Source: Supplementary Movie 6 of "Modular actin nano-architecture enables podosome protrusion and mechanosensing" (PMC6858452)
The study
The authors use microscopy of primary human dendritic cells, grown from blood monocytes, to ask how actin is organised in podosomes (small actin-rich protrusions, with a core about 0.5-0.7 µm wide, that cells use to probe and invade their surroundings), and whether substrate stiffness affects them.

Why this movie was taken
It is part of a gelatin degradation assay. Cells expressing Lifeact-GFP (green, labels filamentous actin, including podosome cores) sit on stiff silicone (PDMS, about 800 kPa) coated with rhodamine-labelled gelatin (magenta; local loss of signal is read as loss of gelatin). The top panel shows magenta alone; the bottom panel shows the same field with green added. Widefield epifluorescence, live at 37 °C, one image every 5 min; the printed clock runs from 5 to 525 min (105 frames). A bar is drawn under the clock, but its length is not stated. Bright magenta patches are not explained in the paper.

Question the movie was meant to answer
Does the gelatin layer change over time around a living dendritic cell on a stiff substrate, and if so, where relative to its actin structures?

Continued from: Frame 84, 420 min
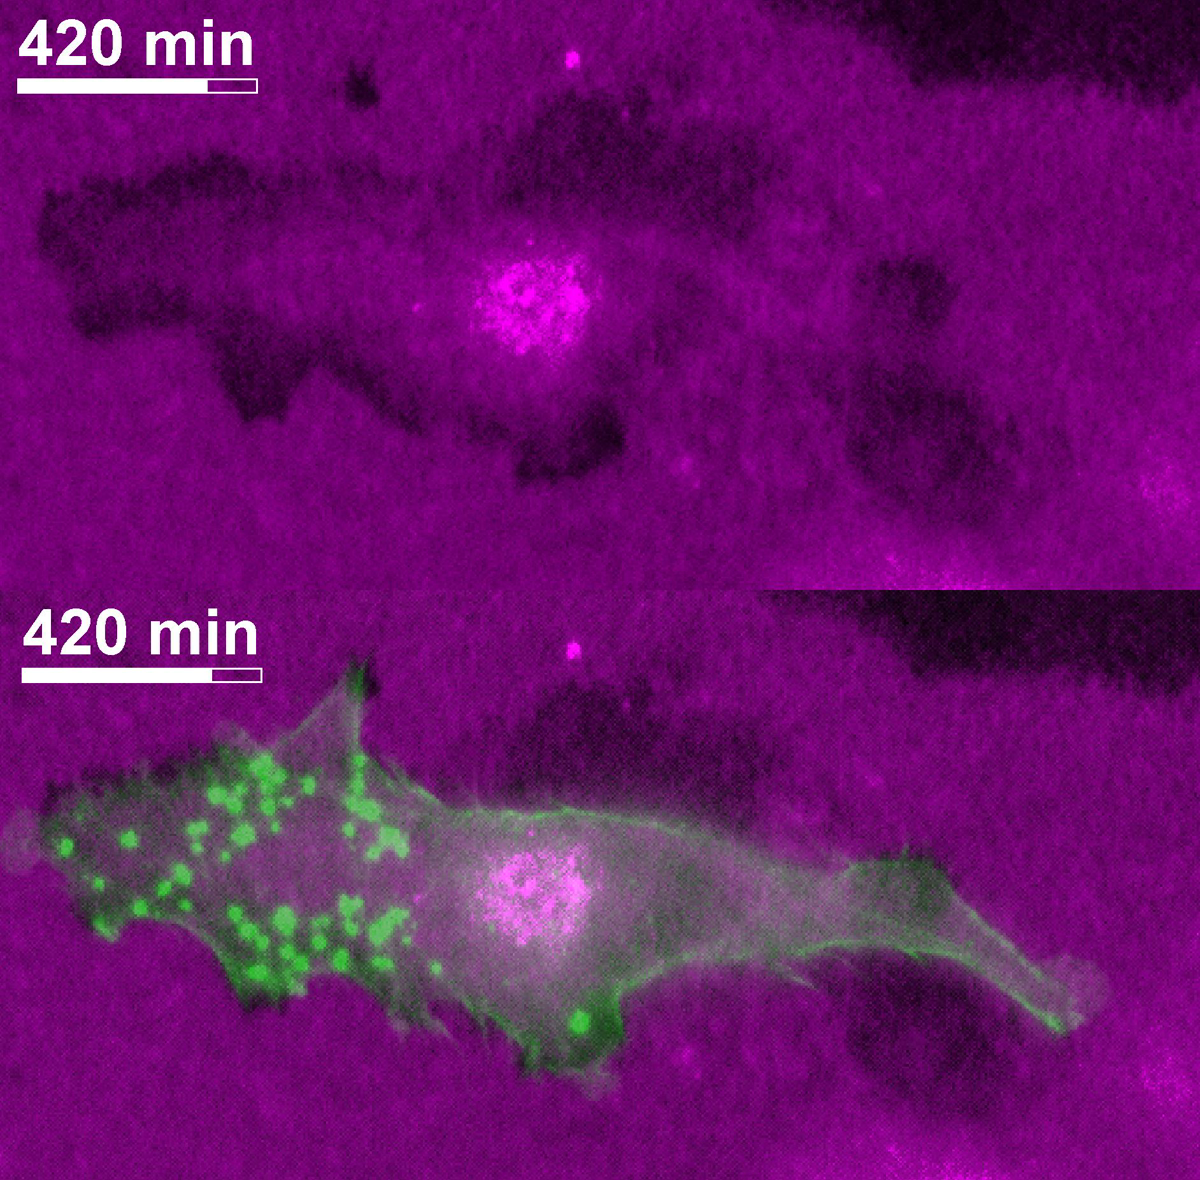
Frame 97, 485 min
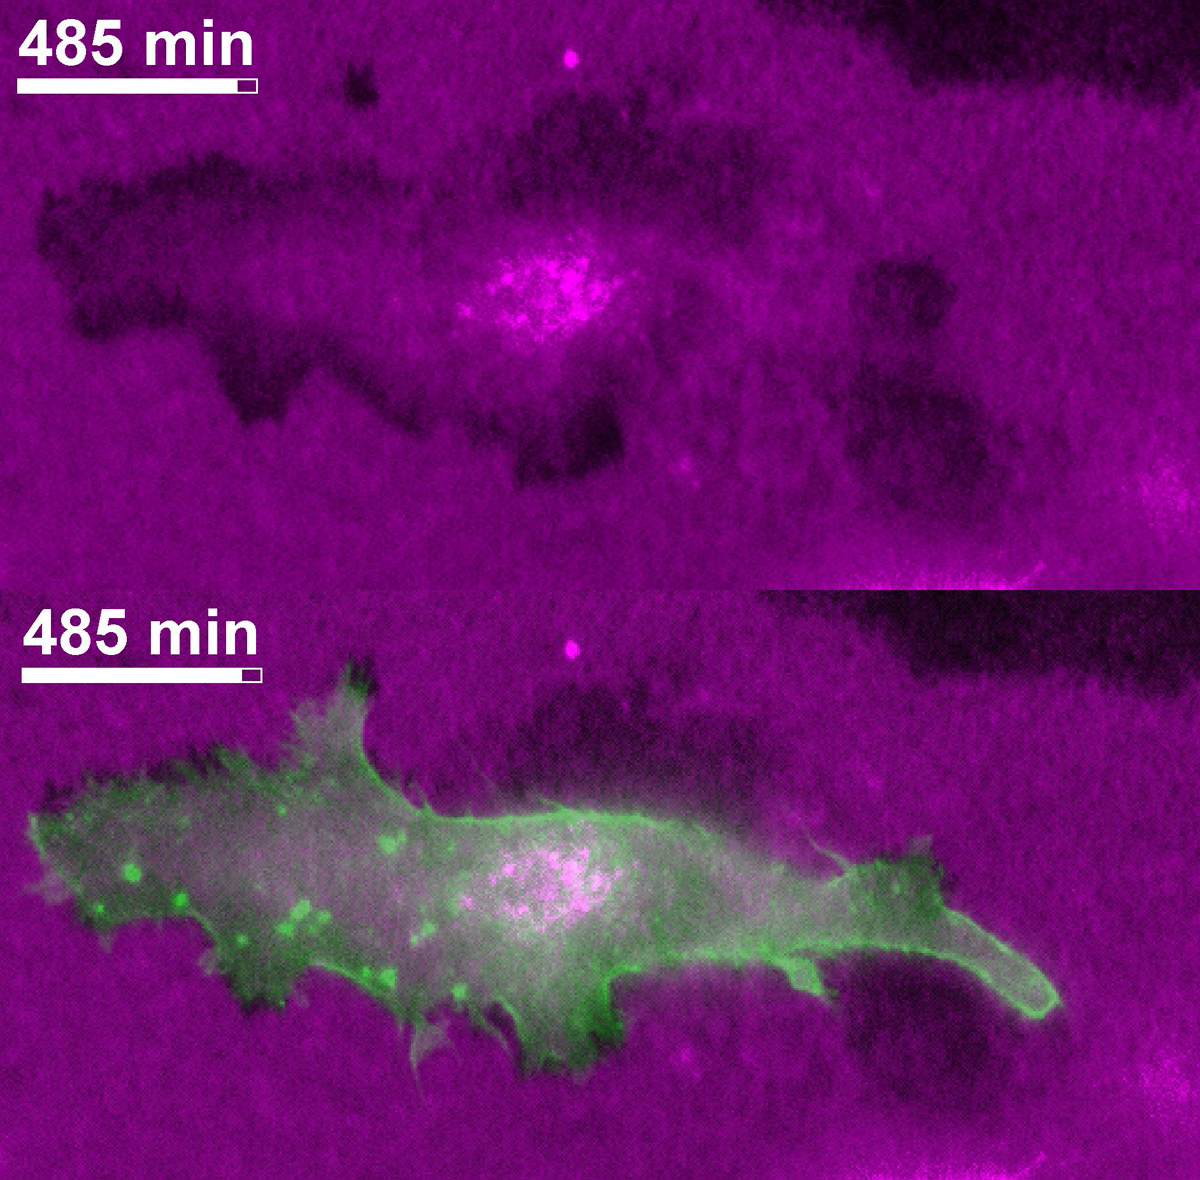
The dendritic cell is losing its lasting podosome clusters, with brief regrouping along the way. Many cores are still spread through the broad end at 430 min. By 440 min the upper ones crowd into a clump while those below the pointed tip thin out, and coarse clumps form along the lower side at 455-465 min. Only scattered, mostly small cores remain by 475-485 min.

The cell keeps its overall footprint as diffuse and cortical Lifeact strengthens. Actin released from cores could feed the cortex, but the diffuse signal has risen for hours and the brightest cores exceed the display range, so the movie cannot show a transfer. RhoA-driven contractility, which dissolves podosomes in dendritic cells exposed to prostaglandin E2 (cited in PMC7907432), could explain the losses, as could cumulative light stress or a rising reporter load. The far tip loses its veil and becomes a blunt, actin-lined end.

The gelatin losses persist without their podosomes. The darkest lower-margin hole looks fuller on its inner side, where a few cores lingered at 430 min and briefly returned at 475 min; further digestion is plausible, although changing perinuclear glow may contribute. The perinuclear puncta spread into an elongated group.

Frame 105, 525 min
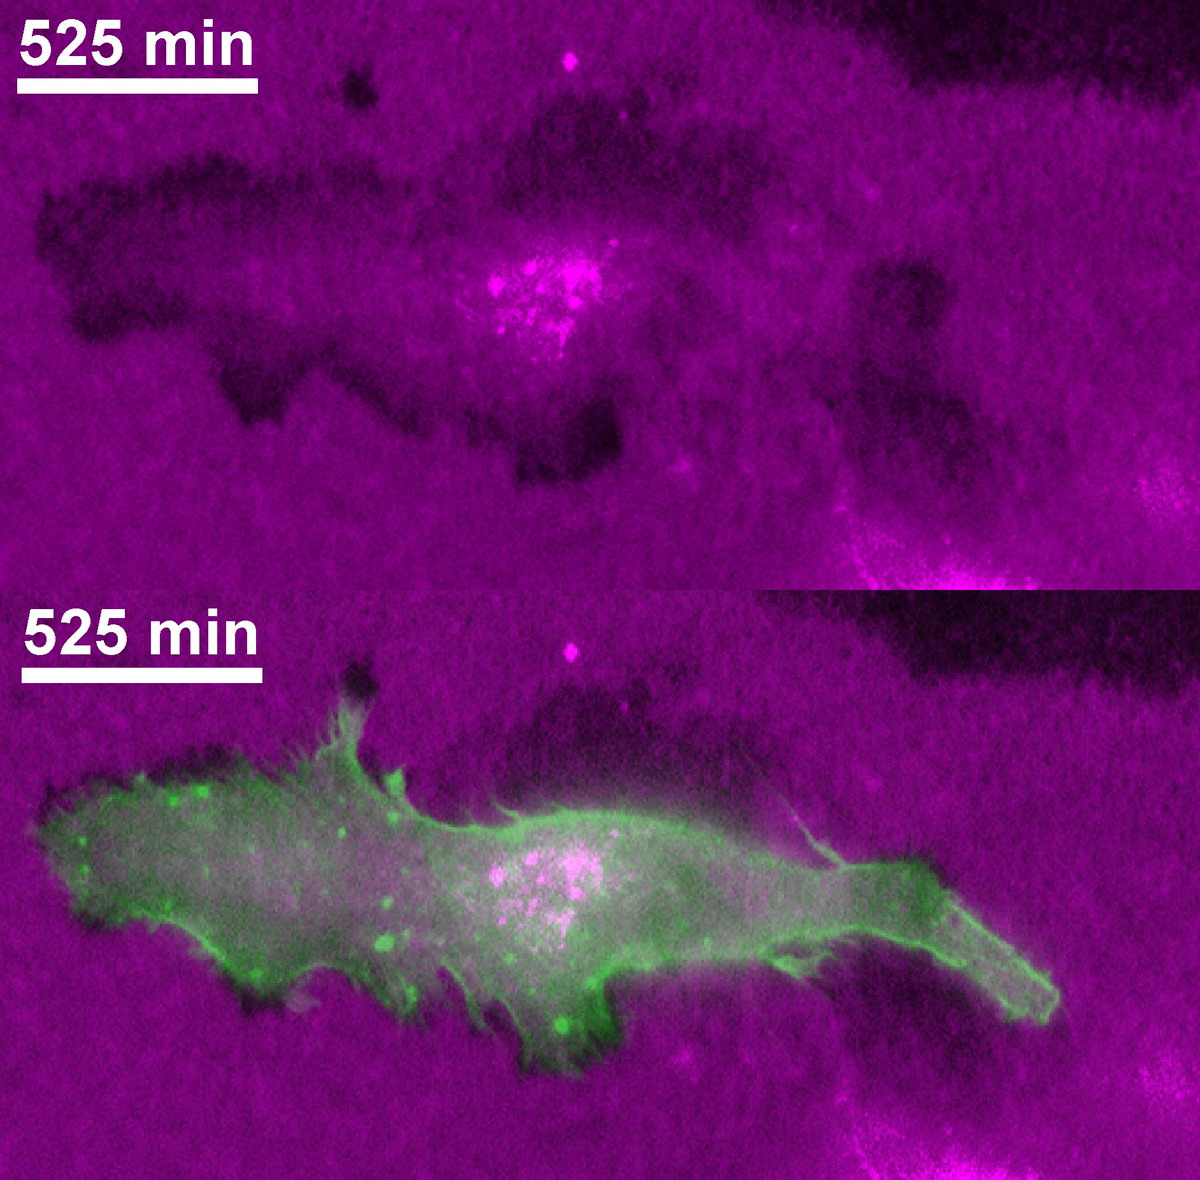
The dendritic cell still assembles podosomes but no longer holds them in stable clusters. Separate cores reappear across the broad end by 490 min, some gather into a clump by 500 min, scatter again at 505 min and coarsen into larger clumps by 520 min. Only a few, mostly small cores remain at 525 min. Actin nucleation therefore continues, while the links or adhesion rings that normally stabilise clusters are probably failing, perhaps under cortical tension.

Even a bright actin spot at the darkest lower-margin hole at 500 min leaves no clear enlargement, as expected if the coat there is already gone. The margin draws back from part of the hole at the lower corner and from the pointed tip's hole by 525 min, and both stay dark, again favouring lasting removal over shading. Over the whole movie, most new loss appeared early, in a band along the cell's margins. Podosomes stood over much of that band, but part of it thinned where cores had left or, at the tip, were never resolved. Local digestion fits, by podosomes and perhaps by other marginal adhesions, and pulling is not excluded.

The neighbour's returning glow partly masks the lower far-end hole.

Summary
A dendritic cell holds the substrate through clusters of actin-cored podosomes, which in other work deliver proteases such as MT1-MMP. Here the cell kept clusters in lasting territories while individual cores moved, dissolved and reformed. At 5 min most clusters sat over nearly continuous gelatin, although a large gap already existed beside the cell. From about 25-55 min, gelatin dimmed along the margins: beneath the broad end and lower-margin clusters, but also under a podosome-free tip and where a cluster had just dissolved. Loss under the far-end clusters became clear by 85-130 min. By 125 min the main pattern was set. Marginal holes deepened until about 185-250 min, then changed slowly although many podosomes remained. Lamellipodial veils came and went over intact gelatin. The far-end podosomes disassembled between 310 and 355 min, and the holes stayed. From about 430 min the remaining clusters became unstable, and by 525 min few cores were left. Diffuse Lifeact rose steadily from about 100 min, long before that, so it does not by itself show actin moving from cores to cortex.

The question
Yes, the gelatin layer changes, and most new loss forms a band along the cell margin, beneath and just outside podosome territories. Both position and podosome history matter. By 130 min at the broad end, gelatin near the edge had lost about 30% where cores had often stood and 5-13% where they had not, while equally core-rich areas well inside had lost only about 11%, although perinuclear glow may hide some inner loss. The match is loose in time: one lower-margin site fell to about 75% of the open coat mostly without cores, and another kept thinning after its cores moved inward. The 355 and 525 min frames show holes persisting after podosomes leave and, in places, after the cell edge withdraws, so shading by the cell cannot explain them. The movie answers where and when, but the mechanism only partly: proteases and focal adhesions were neither labelled nor blocked. With one cell and one stiffness, it cannot show that stiffness matters.

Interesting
First, podosomes may not act alone. The tip makes a compact hole by 65-125 min with an actin spot but no resolved podosomes, and the margin outside the lower band thins under streaked actin. Focal adhesions degrade gelatin in retinal pigment epithelial cells (PMC6706427), and in dendritic cells podosome presence and gelatin degradation can be uncoupled (PMC6401089). I think marginal adhesions contribute, but contractile tearing or lingering protease would look similar. Labelling vinculin and MT1-MMP over the gelatin, and blocking metalloproteases or myosin II separately, would test this.

Second, marginal loss slows after about 250 min while cores persist. At the dark lower-margin hole and the tip the signal is as low as in the bare area away from the cell, so little gelatin remains there to lose. Other margins are not fully bare, and the inner broad end continues to dim, from about 94% of the open coat at 125 min to 82% near 290 min with the perinuclear patch in the same place. Slow digestion inward is plausible; TIRF imaging of the gelatin would remove the glow.

Third, the perinuclear gelatin signal coarsens from haze and fine grains into separate bright puncta by 525 min. Vesicles may be taking up fragments and fusing; I am moderately confident they are vesicles, but focus could contribute. LAMP1 labelling, confocal stacks and an uptake inhibitor would show whether they are lysosomes filled from the coat.

